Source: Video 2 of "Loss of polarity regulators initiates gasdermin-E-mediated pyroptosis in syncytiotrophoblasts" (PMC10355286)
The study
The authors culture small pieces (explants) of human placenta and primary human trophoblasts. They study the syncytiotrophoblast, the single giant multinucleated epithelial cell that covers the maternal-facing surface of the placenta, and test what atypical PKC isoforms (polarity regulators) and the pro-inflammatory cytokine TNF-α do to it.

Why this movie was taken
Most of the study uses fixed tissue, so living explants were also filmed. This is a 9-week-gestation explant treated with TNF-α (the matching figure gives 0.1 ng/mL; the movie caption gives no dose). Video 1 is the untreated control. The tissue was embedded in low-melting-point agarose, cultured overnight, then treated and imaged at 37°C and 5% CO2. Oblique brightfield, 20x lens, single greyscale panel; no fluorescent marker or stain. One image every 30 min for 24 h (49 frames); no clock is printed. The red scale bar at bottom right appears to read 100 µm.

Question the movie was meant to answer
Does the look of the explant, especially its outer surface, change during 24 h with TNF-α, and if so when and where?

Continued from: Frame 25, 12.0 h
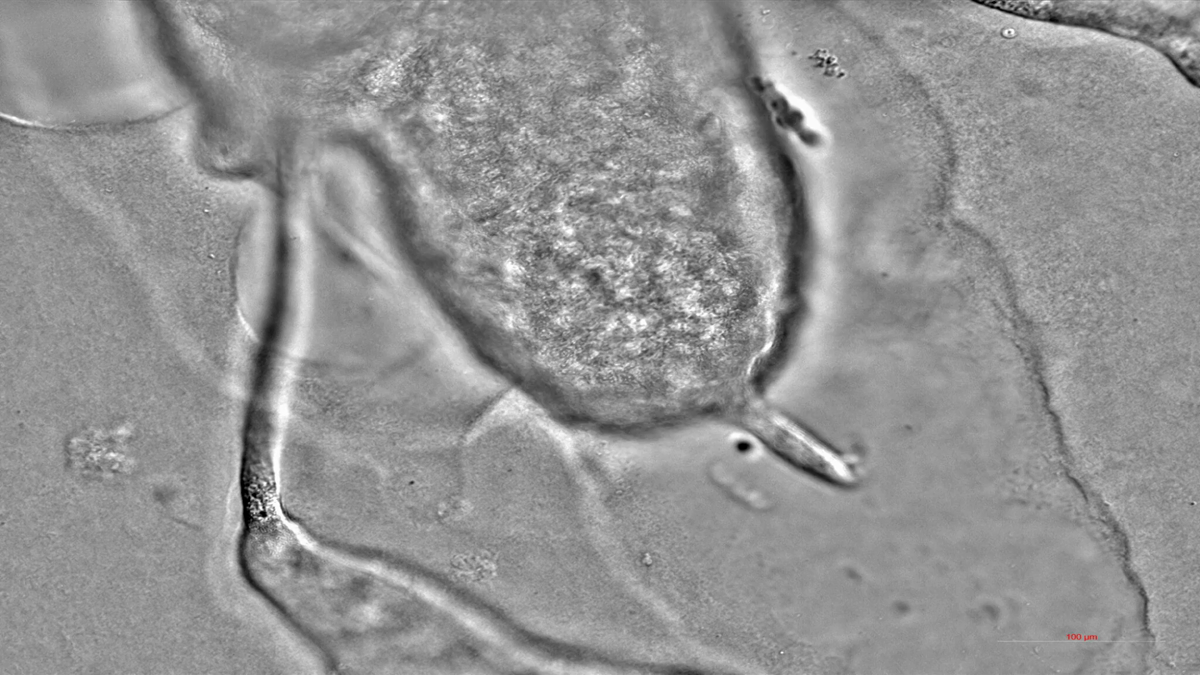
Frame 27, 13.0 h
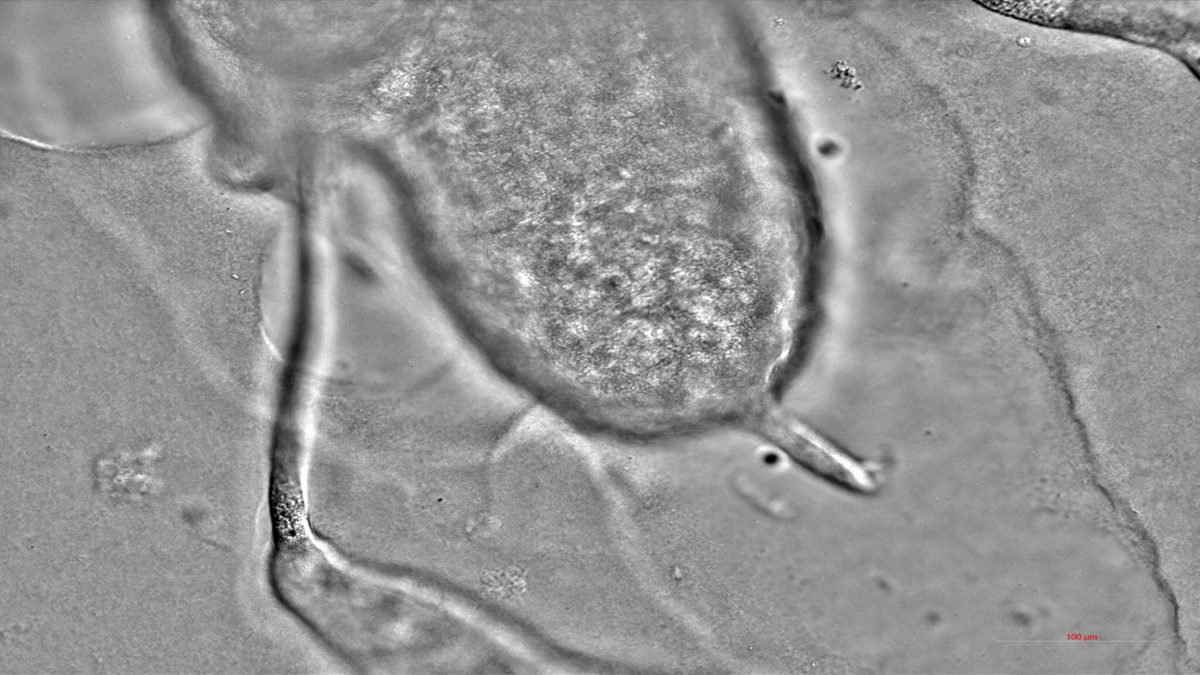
The syncytiotrophoblast keeps its surface as the dark aggregate beside it comes apart or rounds up. At 12.0 h the aggregate lay along the rim. By 12.5 h it had become a compact, two-lobed body just outside, with a small dark spot left on the rim, and by 13.0 h the outer body is a single round form of about cell size, separated by a clear gap. The body and spot stay near the aggregate's former ends, so the middle has dispersed, contracted or left focus rather than the whole mass drifting away.

This favours loosely attached cells or fragments over a growing syncytial lesion. Rounding could mean a motile cell, perhaps a macrophage, retracting its processes, or a dying cell; without a marker, neither is established. The spot may be adherent residue or a tiny bleb.

The rim beneath shows no gap. The sprout, its companion and the stalk are unchanged as everything drifts together, so general damage from TNF-α remains unseen.

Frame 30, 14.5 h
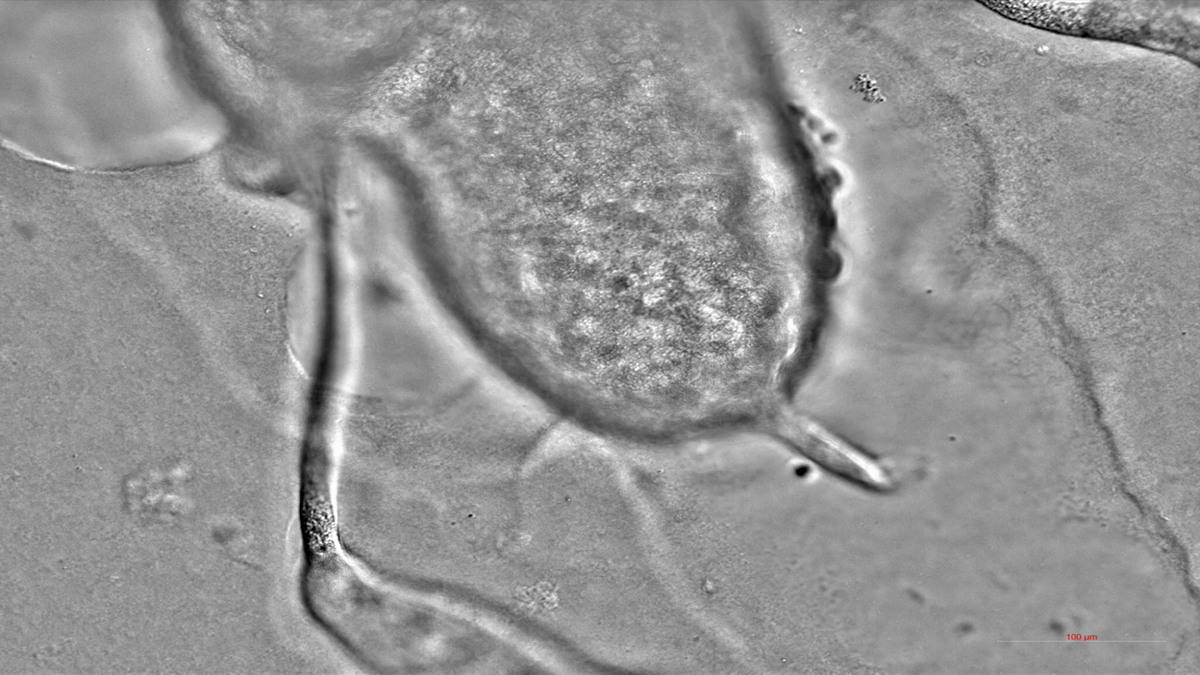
The syncytiotrophoblast now shows its strongest candidate blebbing response so far, still confined to the upper side of the villus. At 13.5 h the rim there carried only a small spot, with the round body just outside. By 14.0 h a lobed cluster occupied that body's place and smaller round bodies sat at the rim above it. By 14.5 h the free cluster is gone, and a chain of rounded bulges, many about cell size or smaller, lines roughly 100 µm of the rim.

The chain holds more material than the cluster appeared to, so simple resettling is less convincing. Repeated activity at one site suggests a locally weakened surface, where membrane separating from cortical actin could swell under cytoplasmic pressure, as in stressed or lytically dying cells. This partly reverses my preference for loose material, although clustered motile cells or fragments remain possible because continuity with the syncytium is unresolved.

The remaining rim, sprout and stalk hold, so any injury is focal; TNF-α's role needs the untreated control.

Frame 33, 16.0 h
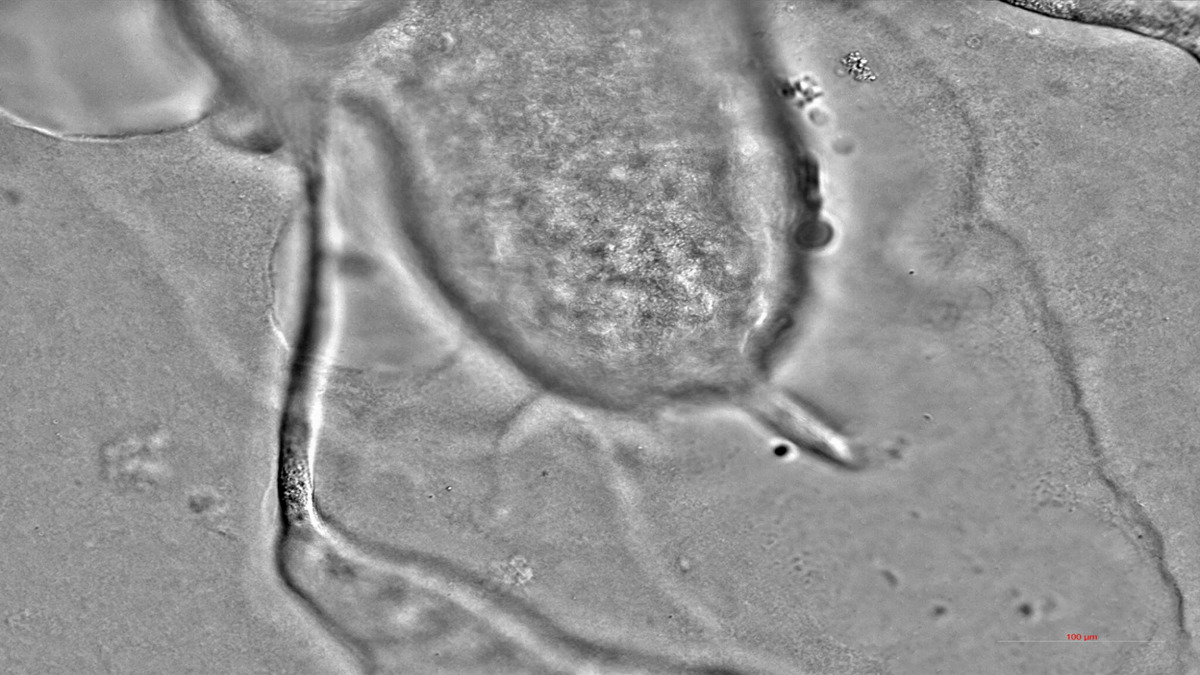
The active patch of syncytiotrophoblast keeps changing, still without spreading to the rest of the surface. By 15.0 h the upper part of the chain has thinned and smooth round bodies lie just outside it. They stay there to 16.0 h, becoming paler, which would fit blebs pinching off, though no frame catches the separation. Above them, a coarsely granular cluster appears in the open space at 15.0 h, and by 15.5 h one like it, probably the same, lies about 20 µm away against the rim, where it persists. A vacuolated or fragmenting macrophage, or another loose cell, fits that arrival better than a bleb raised from the rim.

Lower down, the last bulge is indistinct at 15.0 h, then by 16.0 h is a smooth sphere about 20 µm across at the same place. Swelling again at a fixed site favours a locally weak cortex, although a loose cell rolling into focus could look alike.

The free granular cluster, in place since 11.5 h, stays put in the gel, so loose material remains a real alternative. The sprout and stalk keep their form and the villus has almost stopped drawing back: any injury remains focal, not attributable to TNF-α alone.

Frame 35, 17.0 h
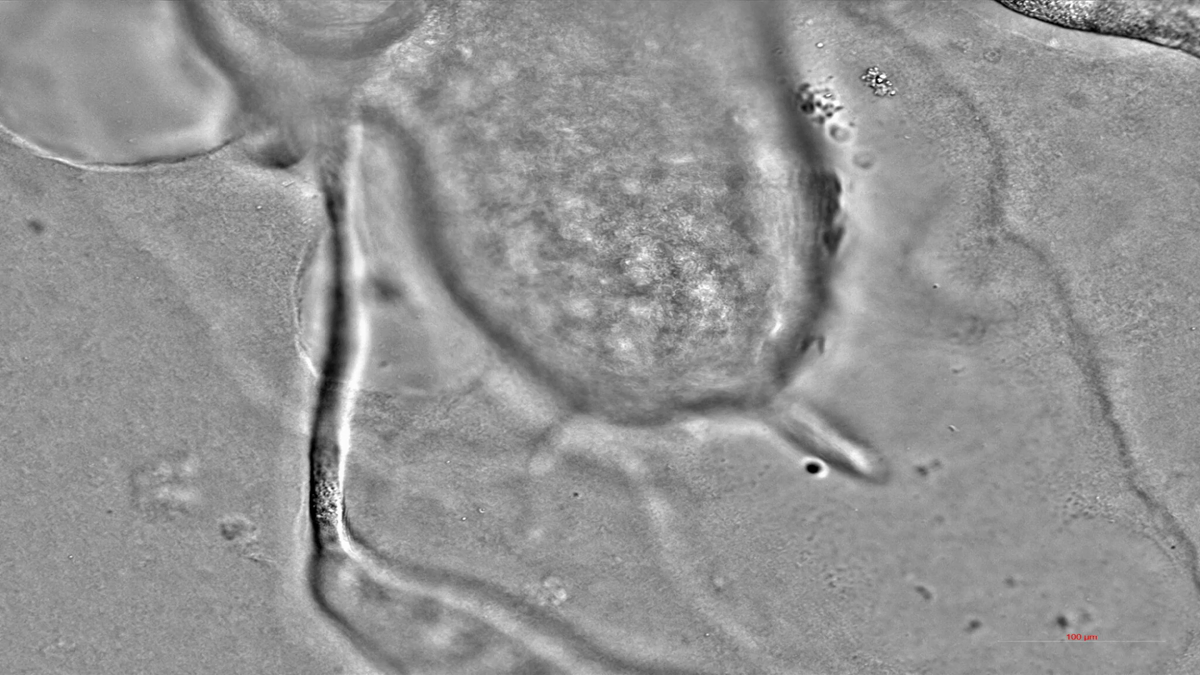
The weak-looking patch of syncytiotrophoblast loses its newest sphere within half an hour. The smooth body about 20 µm across at 16.0 h is absent by 16.5 h, and by 17.0 h a dark, ragged mass about 50 µm long lies flat along the same stretch of rim. The sphere could be a bleb that ruptured or was drawn back as cortical actin reassembled, or a loose cell that spread or rolled away. Its quick loss does not show which, but this rim has now swapped rounded and flattened forms several times, much like the aggregate at 12.0 h.

Just above, the granular cluster still sits against the rim, with small specks nearby, and the two pale bodies keep their distance, so they are not being actively expelled. Near the sprout base, small dark protrusions look sharper, but a streak already lay there at 16.0 h, so focus may explain them.

The sprout, its companion and the stalk hold through the shared drift: still focal activity, not general surface loss.

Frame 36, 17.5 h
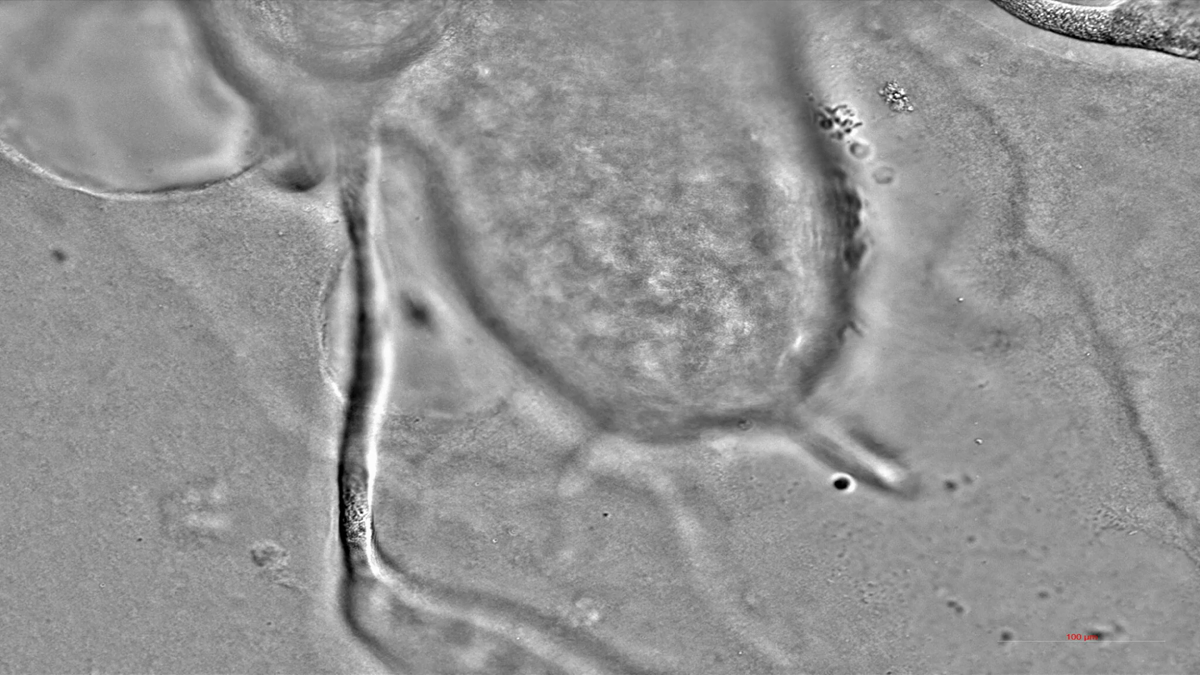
The patch of syncytiotrophoblast that has been changing shape is quieter over this half hour, and the rest of the surface still holds. The dark, ragged mass stays flat along the same stretch of rim, slightly more lobed but not clearly larger, so it has neither rounded up nor come away as the 12.0 h aggregate did. The granular cluster above it, the two pale bodies and the free granular cluster keep their spacing, so nothing is visibly being shed there now.

Nearer the sprout, the small dark protrusions of 17.0 h are gone from their place, and fine projections appear roughly 20 µm farther up the rim. A motile cell or loose fragment moving along the surface would explain this better than a fixed bleb, though focus could contribute. A tiny round body also appears on the tip rim, too small to interpret.

The sprout keeps its length, its doubled outline probably reflecting focus. Stalk, villi and gel drift and rotate together, so no TNF-α-driven spread is evident.

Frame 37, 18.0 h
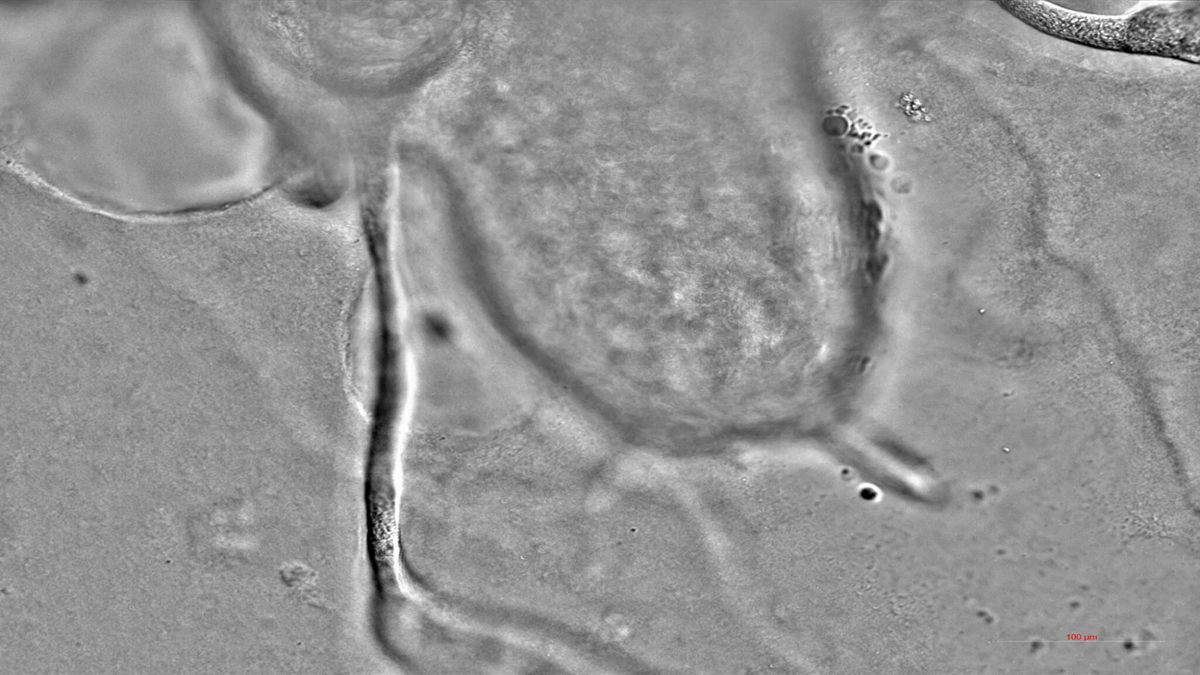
The syncytiotrophoblast's active patch becomes rounded again, at its upper end. A smooth, sharply outlined sphere about 15 µm across now sits between the rim and the granular cluster, with a few smaller round bodies beside it, where only a small dark spot was visible at 17.5 h. A bleb could inflate this quickly if the membrane detached from cortical actin and cytoplasm or fluid filled it. The granular cell swelling as it dies, or a loose cell coming into focus, could look the same, and its attachment to the syncytium is unresolved.

The dark, ragged mass below stays flat, and the two pale bodies keep their spacing, so the change is local. Nearer the sprout, the fine projections are lost and a small dark body lies closer to the sprout base, again favouring mobile material there. A small round body also appears beside the sprout's companion, origin unseen.

The sprout, stalk and remaining rim are otherwise carried along by drift, with no general surface loss attributable to TNF-α.

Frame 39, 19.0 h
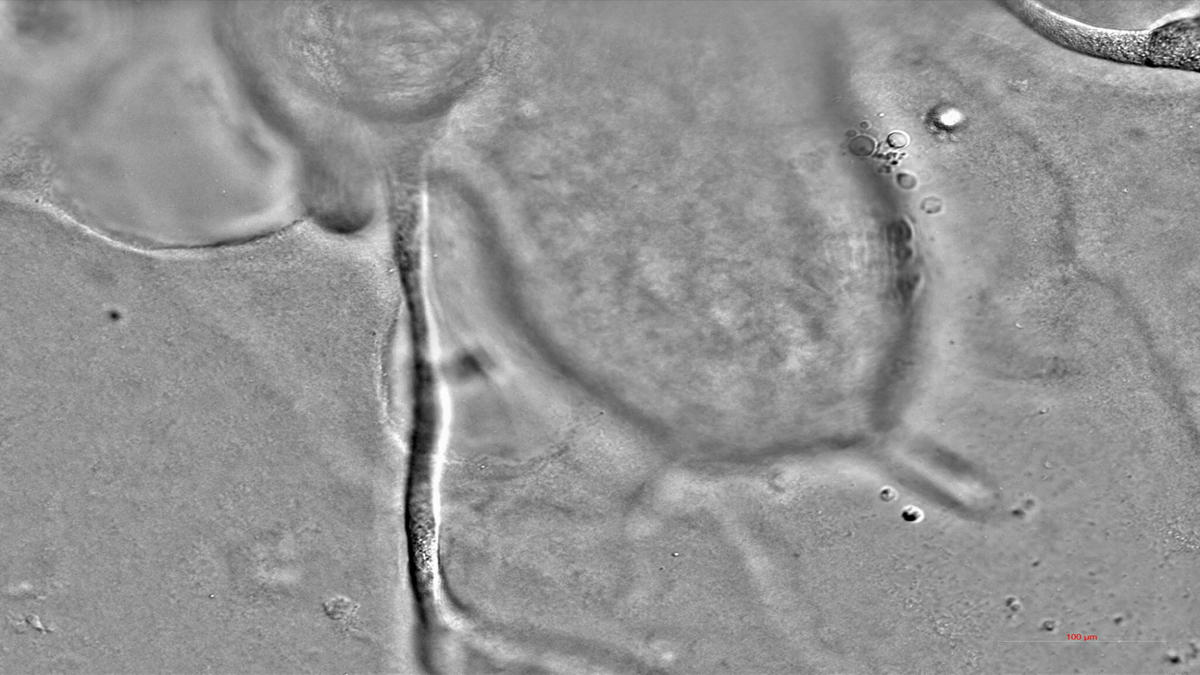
The material beside the syncytiotrophoblast's active patch keeps changing shape, and the ragged mass on the rim loses its flat form: by 18.5–19.0 h it shows as about three rounded lobes in a row. Swelling blebs or adherent cells rounding up would both do this, and changing focus may help to sharpen the lobes.

Away from the rim, a compact, highly refractile round body appears at 18.5 h over the free granular cluster and persists to 19.0 h. Granules still show at its lower edge, so a second body has probably settled on the cluster rather than the cluster itself rounding up. It could be a rounded cell or a dying one. Cells or fragments are therefore still arriving here, which keeps loose material a strong alternative to syncytial blebbing.

At the patch, the 18.0 h sphere lasts the full hour, and by 19.0 h a second, similar round body sits beside it, where part of the rim's granular cluster lay. Vesicles swelling from a dying cell are as plausible as syncytial blebs; these bodies are sharp while the rim is blurred, so attachment remains unproven. Near the sprout base the small dark body is gone by 18.5 h, leaving a fine streak farther up the rim, again fitting mobile material. The sprout and remaining rim hold, with no spread attributable to TNF-α.

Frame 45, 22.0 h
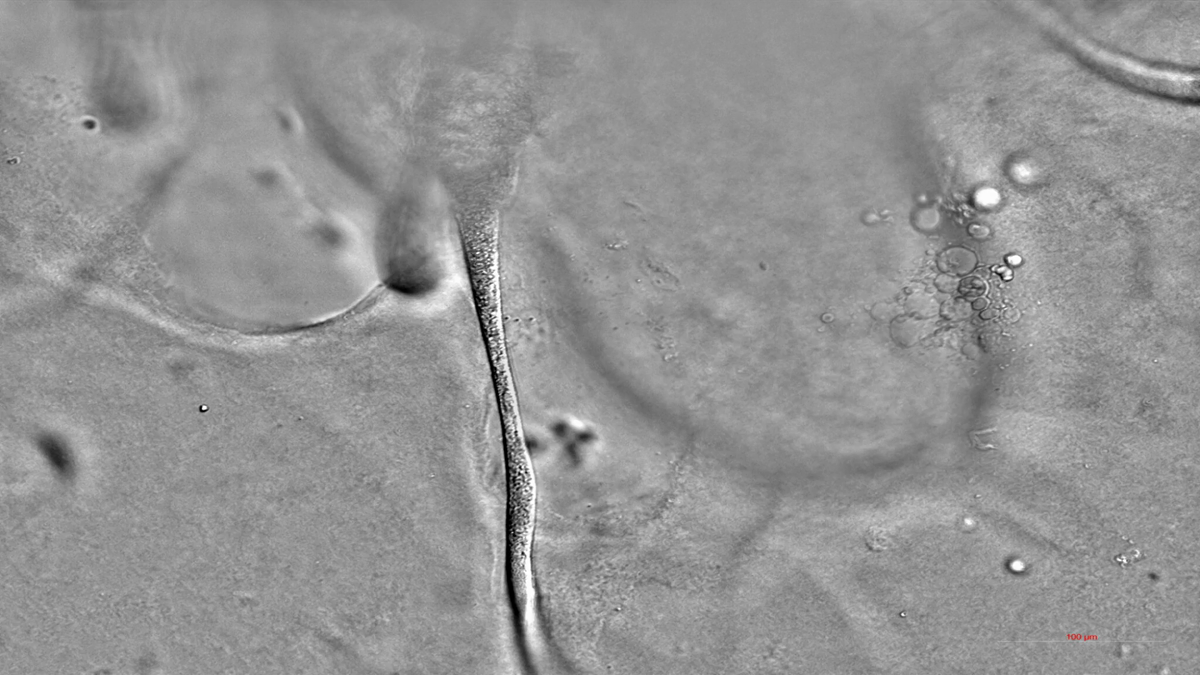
The active patch of syncytiotrophoblast enters its largest and most sustained change so far, as rounded vesicles gather over roughly 100 µm of rim and onto the villus face. The lobes of the former mass separate into a string of rounded bodies by 20.0–20.5 h, and a vesicle about 25 µm across appears beside a smaller sphere at the patch's upper end. Between 21.0 and 22.0 h a vesicle of the same size, with similar granules inside, comes to lie about 35 µm farther toward the tip, among the others. It is probably the same one, so this vesicle is mobile and not a bleb fixed to one point of the membrane.

The pile may therefore grow partly by gathering. Swollen, dying cells collecting here would explain this, as would blebs that have already detached from the syncytium; attached blebs, with membrane lifting from failing cortical actin, remain possible for the others. Refractile bodies also collect just outside, a second by 19.5 h and another near the vesicle by 21.0 h; shedding is not seen.

Focus adds to the effect. Pale rounded outlines already lie on the villus face at 19.5–20.0 h and sharpen as the focus moves, just as granular patches elsewhere on that face come into view. The rim and sprout blur, so a breach cannot be judged. The dark material between stalk and villus also opens into several lobes. This late change is mainly focal and compatible with TNF-α, but not proof.

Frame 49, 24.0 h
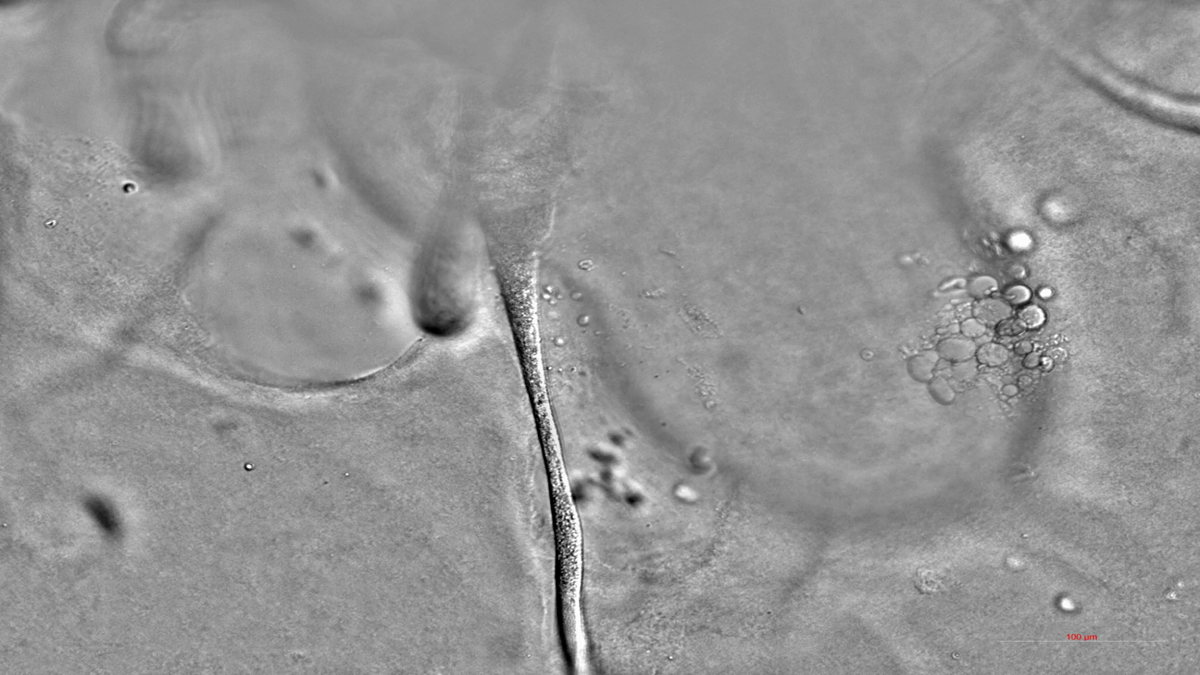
The syncytiotrophoblast's active patch ends the day packed with vesicles, the most sustained change in the movie. The affected stretch remains roughly 100 µm long. The vesicles, many 15–25 µm across, are tightly packed by about 23.0 h and remain so at 24.0 h. The granular patches elsewhere on the villus face stay equally sharp from about 22.5 h, so focus alone does not explain the packing after that.

Parts of the pile still move. The smooth vesicle that lay apart at 22.0 h has joined its upper edge by 23.0 h. Elongated bodies along the inner edge change place and shape between frames, one of them with a tapering extension at 23.0 h, which suggests crawling cells. A refractile body just outside is seen at 23.5 h only. Dying or motile cells gathering on the surface are therefore at least as plausible as blebs still attached to the syncytium, and blebs that had come free could look similar.

On the stalk side, a few small round bodies seen from 23.0 h become more numerous by 24.0 h, when two larger ones also appear near the rim. The dark aggregate there keeps rearranging and spreads, so loose material contributes on that side too. The blurred villus outline and the stalk persist, showing no general collapse. The surface change is late and mainly focal; linking it to TNF-α requires the untreated control.

